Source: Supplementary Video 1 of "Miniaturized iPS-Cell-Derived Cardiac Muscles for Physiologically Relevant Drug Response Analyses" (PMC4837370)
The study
The authors mix cardiomyocytes derived from human induced pluripotent stem (iPS) cells of a healthy volunteer with stromal cells (fibroblasts) made from the same iPS cells, at 1:1. They seed the mix, without matrix gel, into dogbone-shaped through-holes in a PDMS silicone stencil to form small heart-muscle tissues, and test their contraction and drug responses.

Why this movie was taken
It is part of the basic description of the tissues while still in their stencil, with no mention of pacing or drug. It is a single transmitted-light view of an array; no fluorescent marker is shown. Each hole has two square "knobs" joined by a narrow "shaft"; the tissue is the darker, textured material inside. Red arrows are overlaid by block-matching motion-tracking software and give the direction and size of local contractile motion. Frame interval, tissue age and scale bar are not given; the paper's chosen design has knobs 500 µm wide and a shaft 100 µm wide.

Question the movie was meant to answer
Where and when does contractile motion occur in each tissue, and how does its timing compare between neighbouring tissues?

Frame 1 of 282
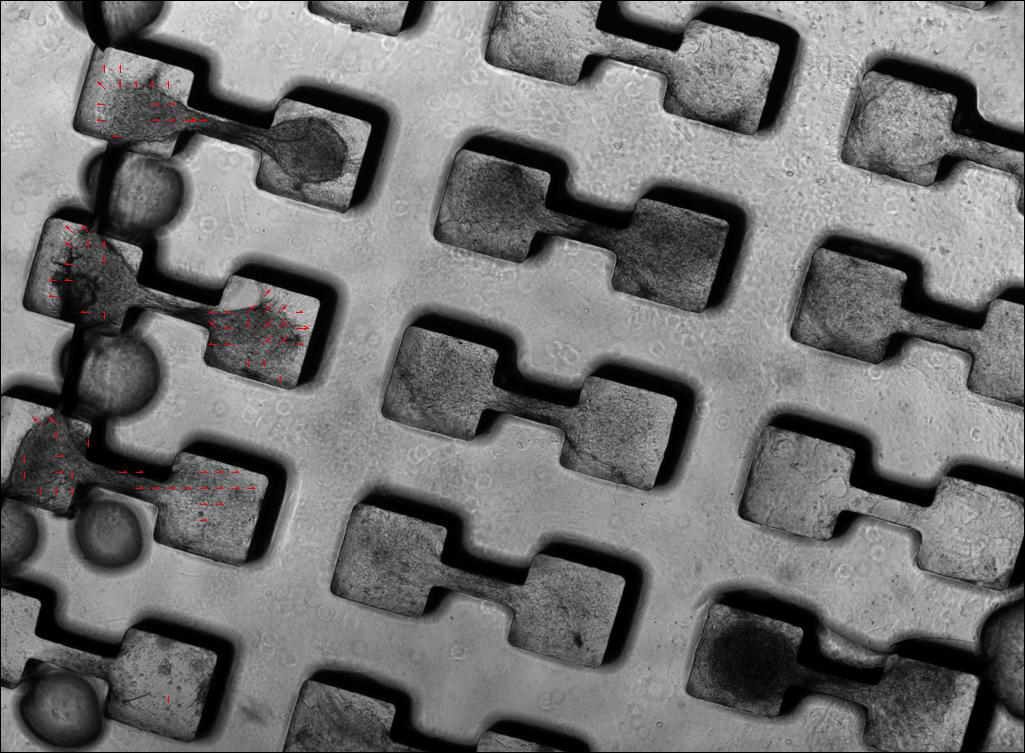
Each dogbone hole holds a miniature heart muscle of iPS-derived cardiomyocytes and stromal fibroblasts. Without added gel, the cells must hold together through their own junctions and whatever matrix they secrete, and fibroblast traction probably helps compact them. In cardiac tissue generally, pacemaker-like cardiomyocytes fire spontaneously, gap junctions spread the action potential, and the calcium rise shortens the sarcomeres. The knobs provide tissue mass and anchorage, while the narrow shaft should align cells along its axis and concentrate tension there. The movie asks whether each muscle beats as a unit and whether neighbours, in separate holes, keep their own rhythm.

Compaction already varies: most tissues fill their holes, whereas those along one edge have pulled away from parts of the knob walls and drawn into dense masses joined by fibrous, stretched-looking shafts. Motion is also uneven. Three adjacent edge tissues carry many vectors, a fourth has one, and the rest have none, so they are either between beats or moving below the tracking threshold. In the middle of the three, vectors in both knobs point largely away from the shaft, which could be recoil during relaxation or knob muscle pulling on the shaft; one frame cannot decide. A dark band runs from hole to hole past one knob of each of these three. It is as dark as the hole walls and is probably a slit in the silicone rather than tissue, but the second and third tissues narrow to a point at its mouth, so a cellular bridge could lie hidden in it.

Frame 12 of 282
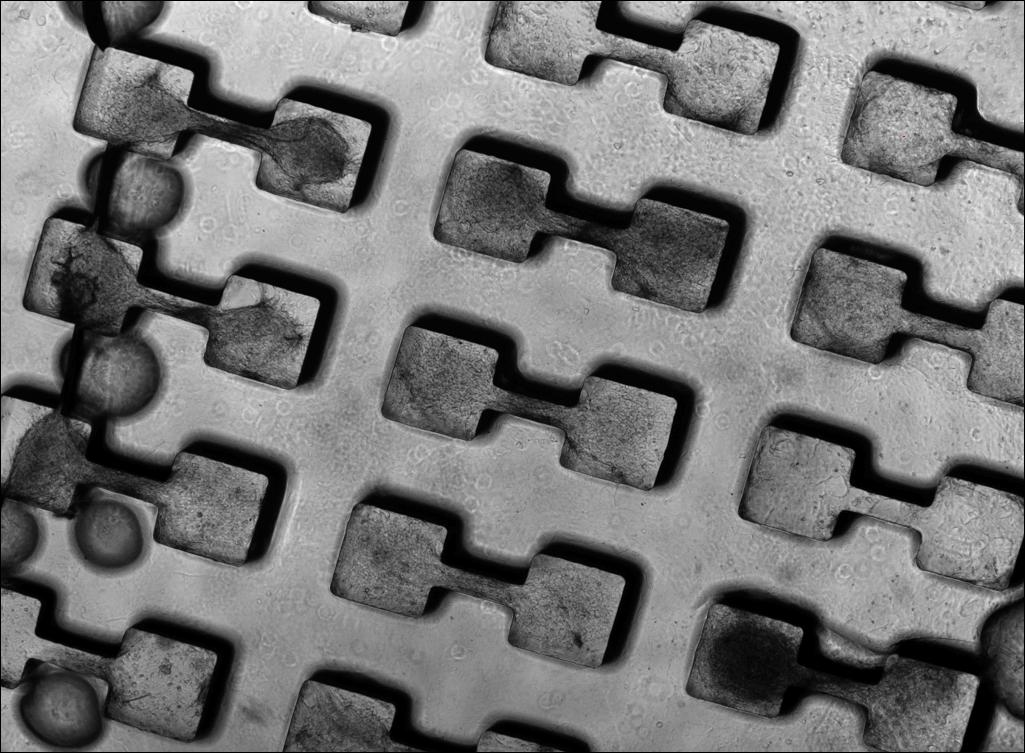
The three edge muscles finish a movement and fall quiet together, most likely the end of relaxation followed by diastolic rest. Their vectors thin out over the first few frames, are gone by about frame 5 and do not return by frame 12. A contraction should be followed by a return stroke, and none is evident, so this favours recoil for the earlier outward motion, although a held contraction is not excluded. In cardiomyocytes generally, relaxation follows as calcium is pumped back into the sarcoplasmic reticulum and cross-bridges detach, and stretched matrix and attachments help restore length.

The dense muscle at the opposite corner was probably already shortened when the movie began and now lets go. Small vectors appear in both knobs at frame 7, and by frame 9 the tissue of its lighter knob spreads clearly toward the walls and then stops. It relaxes about seven frames after the edge trio, so these muscles differ in timing. The trio's shared stop could reflect coupling or chance; one cycle cannot tell. Most other muscles show no coherent motion, and the lone vectors are probably tracking noise.

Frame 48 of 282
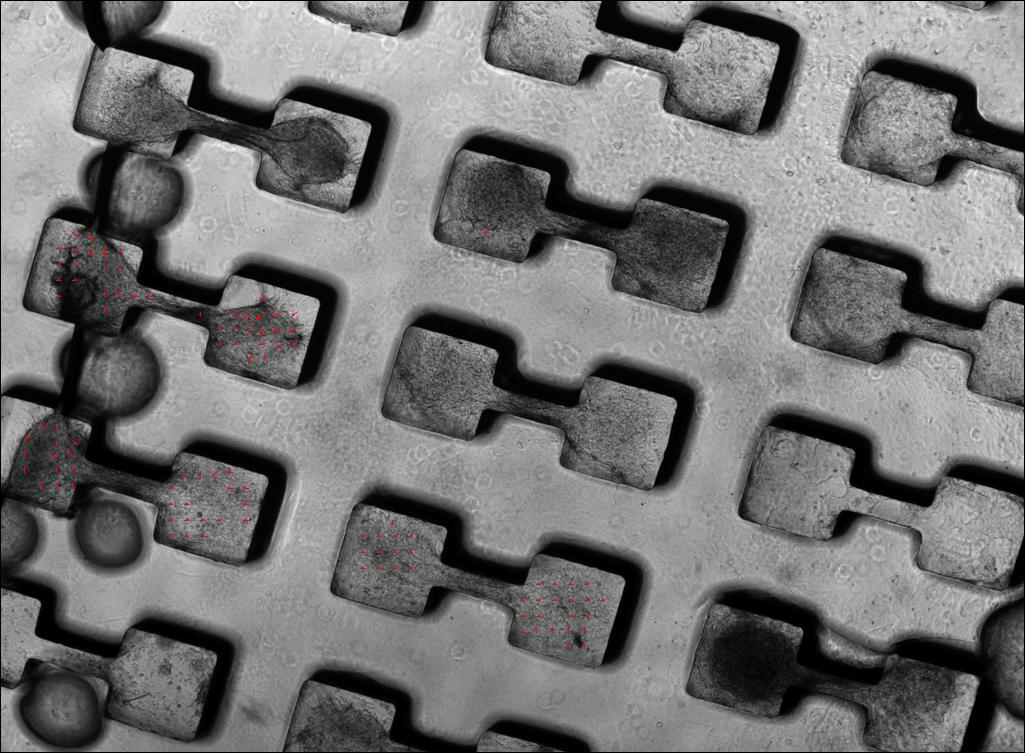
Every muscle that was still has now beaten, so the earlier quiet was diastole, and the array runs on several rhythms. The upper-corner group starts at 13-14, the darkest muscle and the partly visible one at the bottom at 16-17, and the four edge muscles, the central muscle and its lower neighbour at about 19-20. In each, tissue shortens, stays still for a few frames and spreads back, so the edge trio's motion at 25-30 is the return stroke of that beat. Vectors fill both knobs almost together where both are in view, so excitation probably crosses the shaft within each muscle, as expected with gap-junction coupling.

The next round is more spread out. The upper-corner muscles shorten again at 35-38, about 22 frames after their first beat, and relax at 41-45. The dense corner muscle shortens at 41-43, about five frames after they do. The darkest and bottom muscles follow from 43, the fourth and third edge muscles from 46, and the second edge muscle and lower neighbour at 47-48, giving cycles near 27-28 frames. The first edge muscle and the central muscle have not started again by 48. The crowding near frame 20 thus came partly from different rhythms coinciding. The palest muscle shows a few inward vectors at 16-17 and 38, just after the upper-corner group, perhaps a very weak beat.

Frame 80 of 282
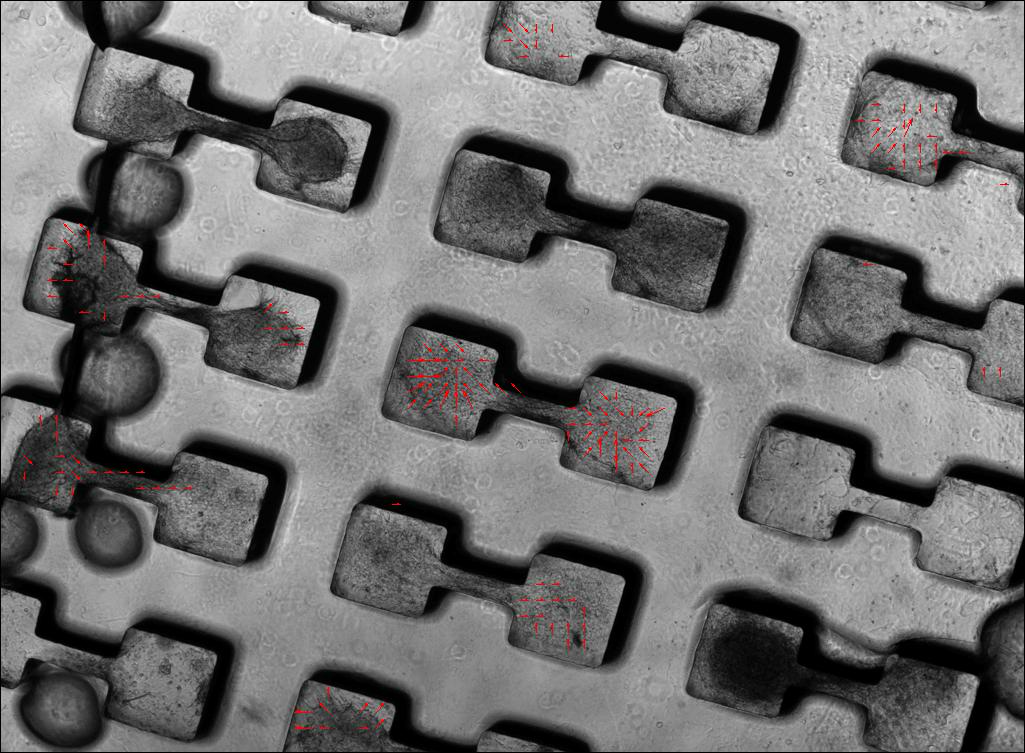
The edge muscles beat in a fixed order. The fourth and third, which began at 46, begin again at 72; the second, at 47, begins again at 73; the first comes last, at 49 and 76. Each cycle is therefore about 26-27 frames. Outward recoil follows at 53-58, and at 79-80 the second and third are recoiling again. The repeated order suggests coupling along this edge, although similar rates could hold it for a few beats. The bottom muscle also starts with the third at 72.

The central muscle shortens at 49-51, spreads back at 56-58 and beats again from 79. At 80 its vectors converge on the middle of each knob, as expected if the knob cells pull in many directions and shorten toward a common centre. Both knobs contract together, so excitation probably crosses the shaft within about a frame. Its lower neighbour runs a frame or two ahead, from 48 and from 77.

The darkest muscle relaxes at 50-54 and then rests. The dense corner muscle relaxes at 51-54, about ten frames after it shortened, later than the six to seven frames seen in most others. The upper-corner group beats at 57-62 and starts again at 79-80, holding its 22-frame cycle, but the dense corner muscle does not follow its beat at 57-62. The array is quiet at 63-64 and 68-71. Neighbours thus differ in phase.

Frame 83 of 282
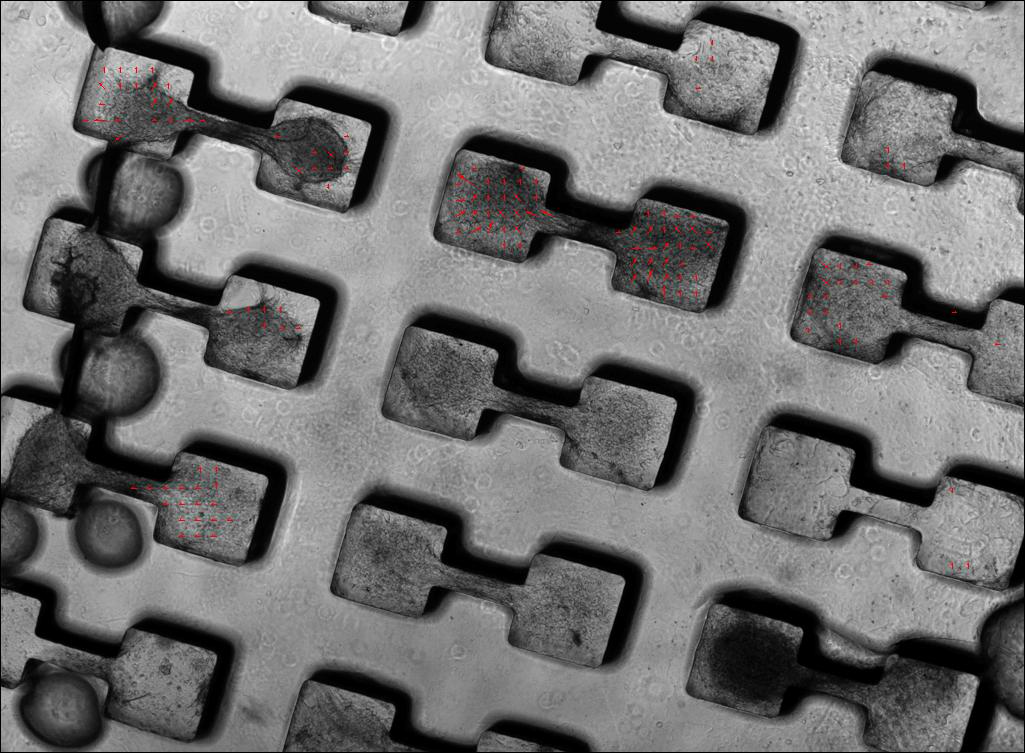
The edge muscles relax in the order in which they shortened. The second's tissue is still spreading outward at 81-82 and subsides at 83, while the third's recoil moves from shaft to far knob. The first, which shortened at 76-78, recoils last: outward vectors fill mainly one knob and the shaft at 82, then both knobs at 83. One excitation reaching the first muscle late would give this order, but separate pacemakers of similar rate could too.

The darkest muscle starts a new contraction, with a few vectors in one knob at 82 and both knobs filled at 83. Its last start was at 43-44, nearly 40 frames ago, against about 27 frames for the interval before, so its rhythm is irregular. This start comes about two frames after the upper-corner group's. Such one-sided starts could mean excitation beginning in one knob and crossing the shaft, although uneven stiffness or the tracking threshold could mimic a delay. One upper-corner muscle likewise shows shortening shift from knob to knob.

The central muscle's converging motion fades by 82 without visible reversal. If vectors report frame-to-frame motion, it has probably reached peak shortening.

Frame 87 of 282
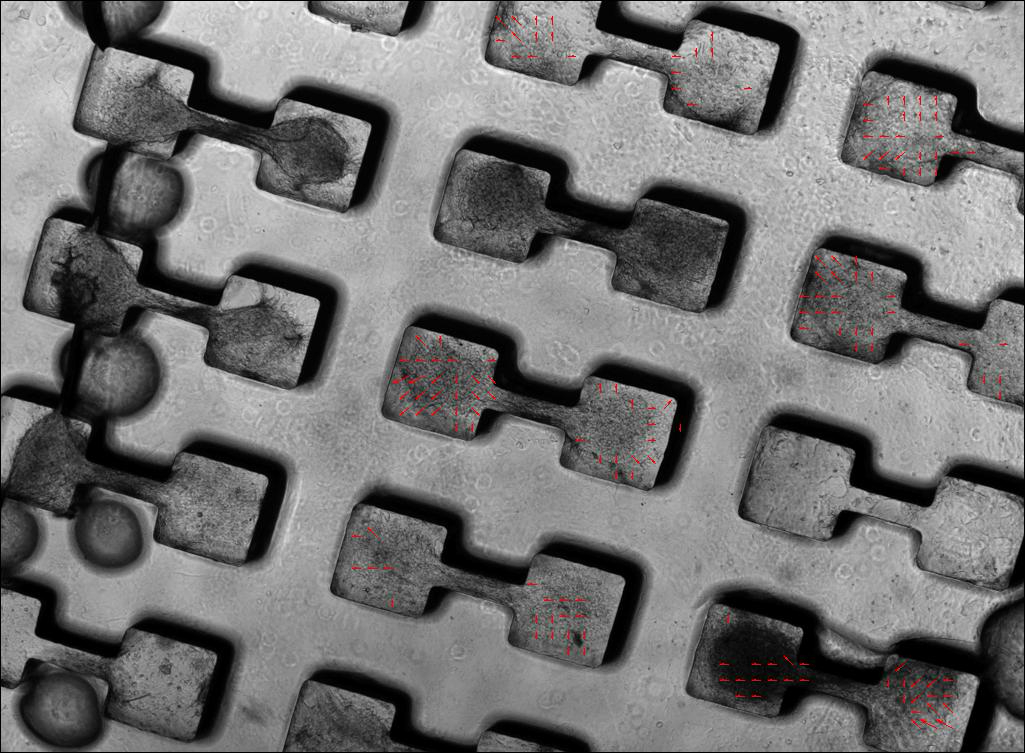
The central muscle now relaxes, completing the beat seen at 80. Its inward motion ended by 82, it stayed still through 85, then its tissue spread outward in one knob at 86 and both at 87. That supports reading the quiet interval as held shortening, so an absence of vectors need not mean diastole. In cardiomyocytes generally, calcium keeps cross-bridges engaged until it is pumped away; stretched matrix and wall attachments then probably restore length.

The darkest muscle is about one phase behind: its tissue gathers toward the knob centres at 83-84, slows at 85 and stops by 86, with its knobs still drawn in.

The three upper-corner muscles move together at 87, largely outward, probably relaxing after their motion around 80. Their shared timing could be coupling or coincidence. The dense corner muscle moves in one knob at 85, then in both by 86, consistent with spread across the shaft. The first edge muscle stops by 85.

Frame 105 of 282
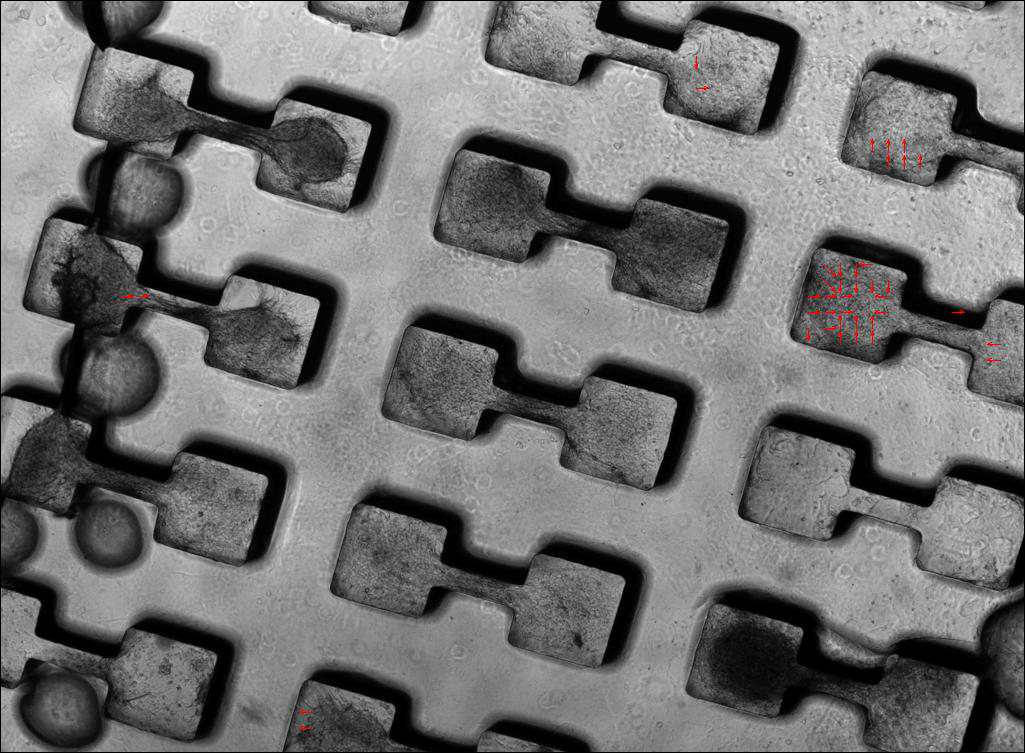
The upper-corner muscles start another beat, but not in perfect step. Two show motion at 102, when the third has barely begun; by 105 that third muscle's tissue converges on the knob centre, the shortening pattern seen earlier. Their starts near 14, 36, 58, 80 and 102 give a steady cycle of about 22 frames. The stagger fits separate pacemakers with similar rates or a short delay between coupled tissues.

The edge muscles repeat their order: the third starts at 98, the fourth at 99, the second at 100 and the first at 102, each about 26 frames after its last start. The first has now trailed the second by two to three frames in three successive beats, so they keep step rather than drift, although near frame 20 it was slightly ahead.

The darkest muscle relaxes at 89-90, and the array is quiet at 93. The dense corner muscle relaxes at 96-98, about ten frames after it began to shorten, having stayed drawn in and still between. Both of its observed starts, at 41 and 85, came about five frames after an upper-corner beat, and the upper-corner beat between them drew no response. It may be driven by every second beat of that group, or simply beat at about half its rate.

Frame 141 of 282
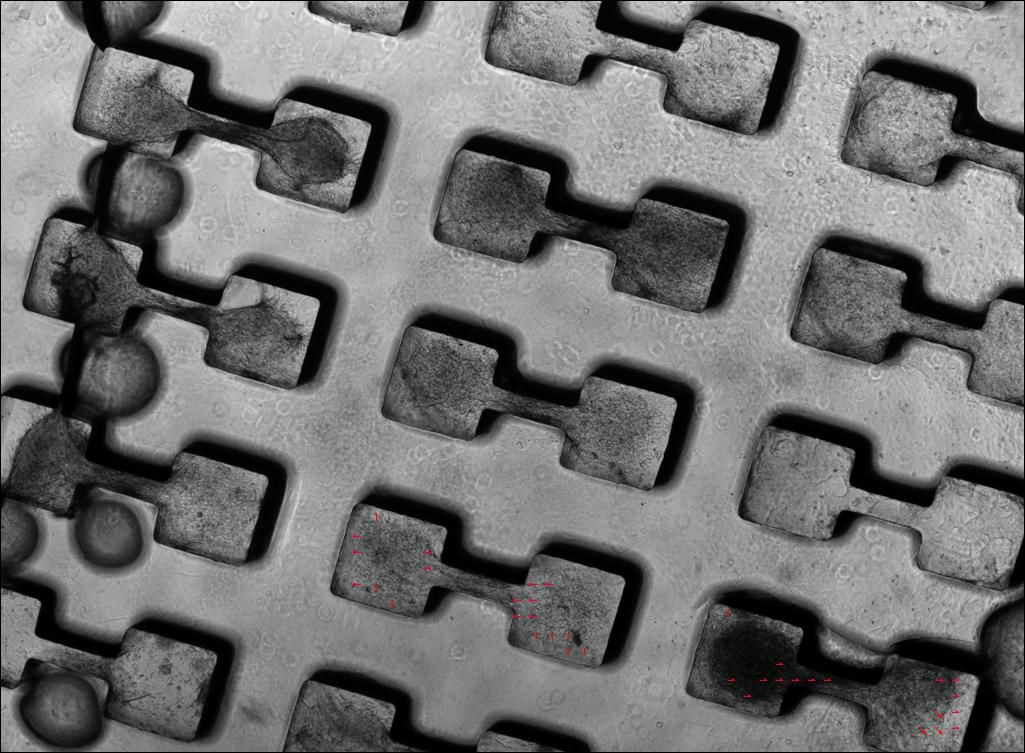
The edge muscles keep a regular, ordered rhythm. After recoil at 105-111, the third and fourth shorten from 126, the second from 127 and the first from 129, and the trio spreads outward at 133-138. The second's starts at 20, 47, 73, 100 and 127 stay 26-27 frames apart. The third has led it by about one frame in every beat, while the cycle length itself varied by about two frames, which favours coupling over coincidence. The first follows less tightly.

The lower neighbour shortens at 106-109 and the central muscle at 109-111; both relax by 119 and shorten again at 134-138, the lower neighbour a frame or two ahead as in the two beats before. At 141 it is already spreading back.

The darkest muscle shortens at 108-111 and relaxes by 117, only about 26 frames after its last start, then stays still to 141 while the upper-corner group beats at 124-128. The dense corner muscle shortens at 130-132 and starts to relax at 141. Its starts at 41, 85 and 130 are 44-45 frames apart, twice the upper-corner cycle, each about five frames after that group. This strengthens the idea that it answers every second beat. The palest muscle again shows a few inward vectors at 106 and 128. At 121-123 the array is quiet.

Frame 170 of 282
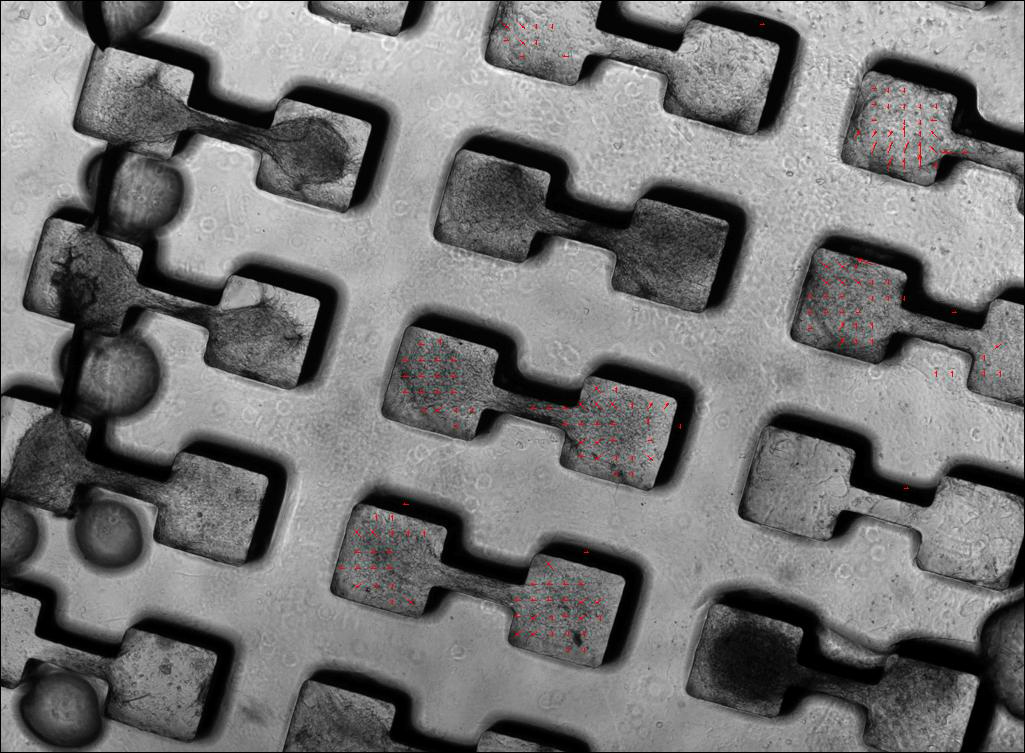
The edge trio beats together again, the third from 153 and the first and second from 154. Motion at 159-164 is their return stroke, and all rest by 165. The first has caught up with the second, which it trailed by one to three frames in the previous four beats, while the third still leads the second by about one frame. The second and third therefore seem firmly tied and the first only loosely.

The upper-corner muscles shorten at 148-151 and relax at 154-157, so their motion at 155 is recoil. They start the next contraction at 169-170, which keeps the 22-frame cycle.

The darkest muscle, still since 117, shortens at 151-155 and relaxes at 159-162. This is about 43 frames after its last start, so it passed over the upper-corner group's beat at 124-128 and then moved a few frames after the next. It may respond to only some of that group's beats, or its own pacemaker may pause.

The central muscle and its lower neighbour relax by 144, shorten at 160-164 and spread outward together at 169-170. The dense corner muscle finishes relaxing by 144 and then stays still.

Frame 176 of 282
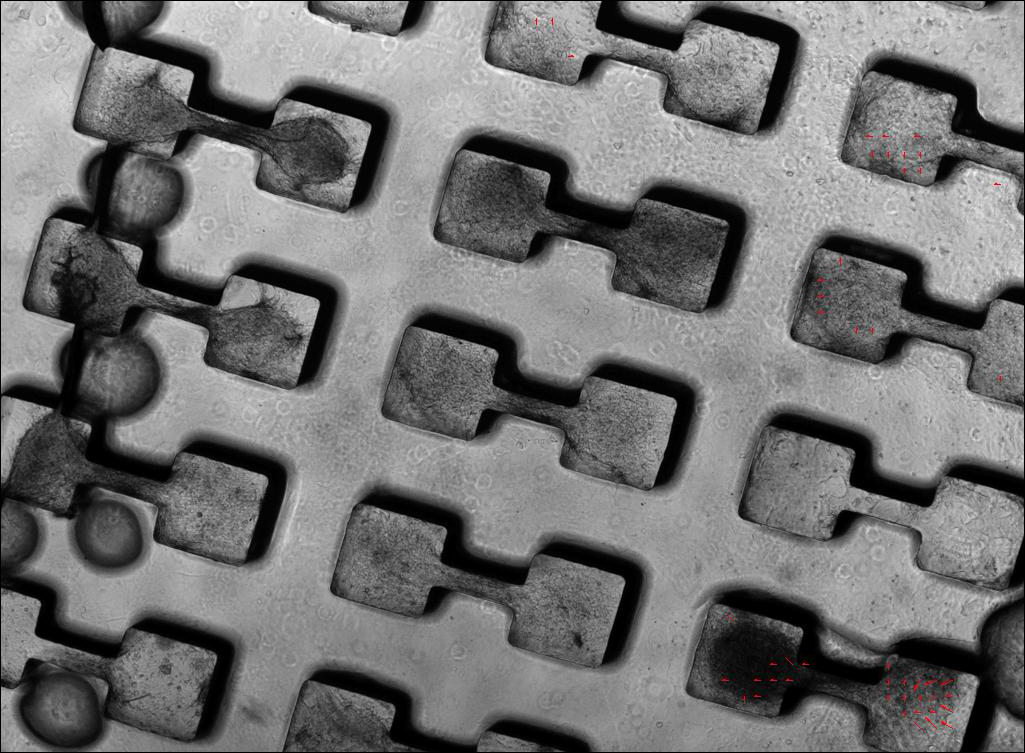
The upper-corner muscles complete their shortening stroke, with tissue converging toward the knob centres at 170-172 and stopping by 173. This supports 170 as a contraction; together with the one at 105, it fits three cycles of about 22 frames. After stillness at 174-175, small vectors return at 176, probably early relaxation, so the pause resembles the held shortening seen before. In one of these muscles, motion leads in one knob at 170 and fills the other at 171-172; the first knob also moves again first at 176. This strengthens the case for excitation crossing the shaft with a delay, although the tracking threshold could contribute. The palest muscle shows a few inward vectors at 172-173, again just after the group.

The central muscle and its next neighbour finish spreading outward by 171 and stay still, a return to diastole. The dense corner muscle starts moving in both knobs at 176, about 45 frames after its last contraction and five frames after the upper-corner group, having passed over that group's beat at 148-151. The edge trio and darkest muscle rest throughout.

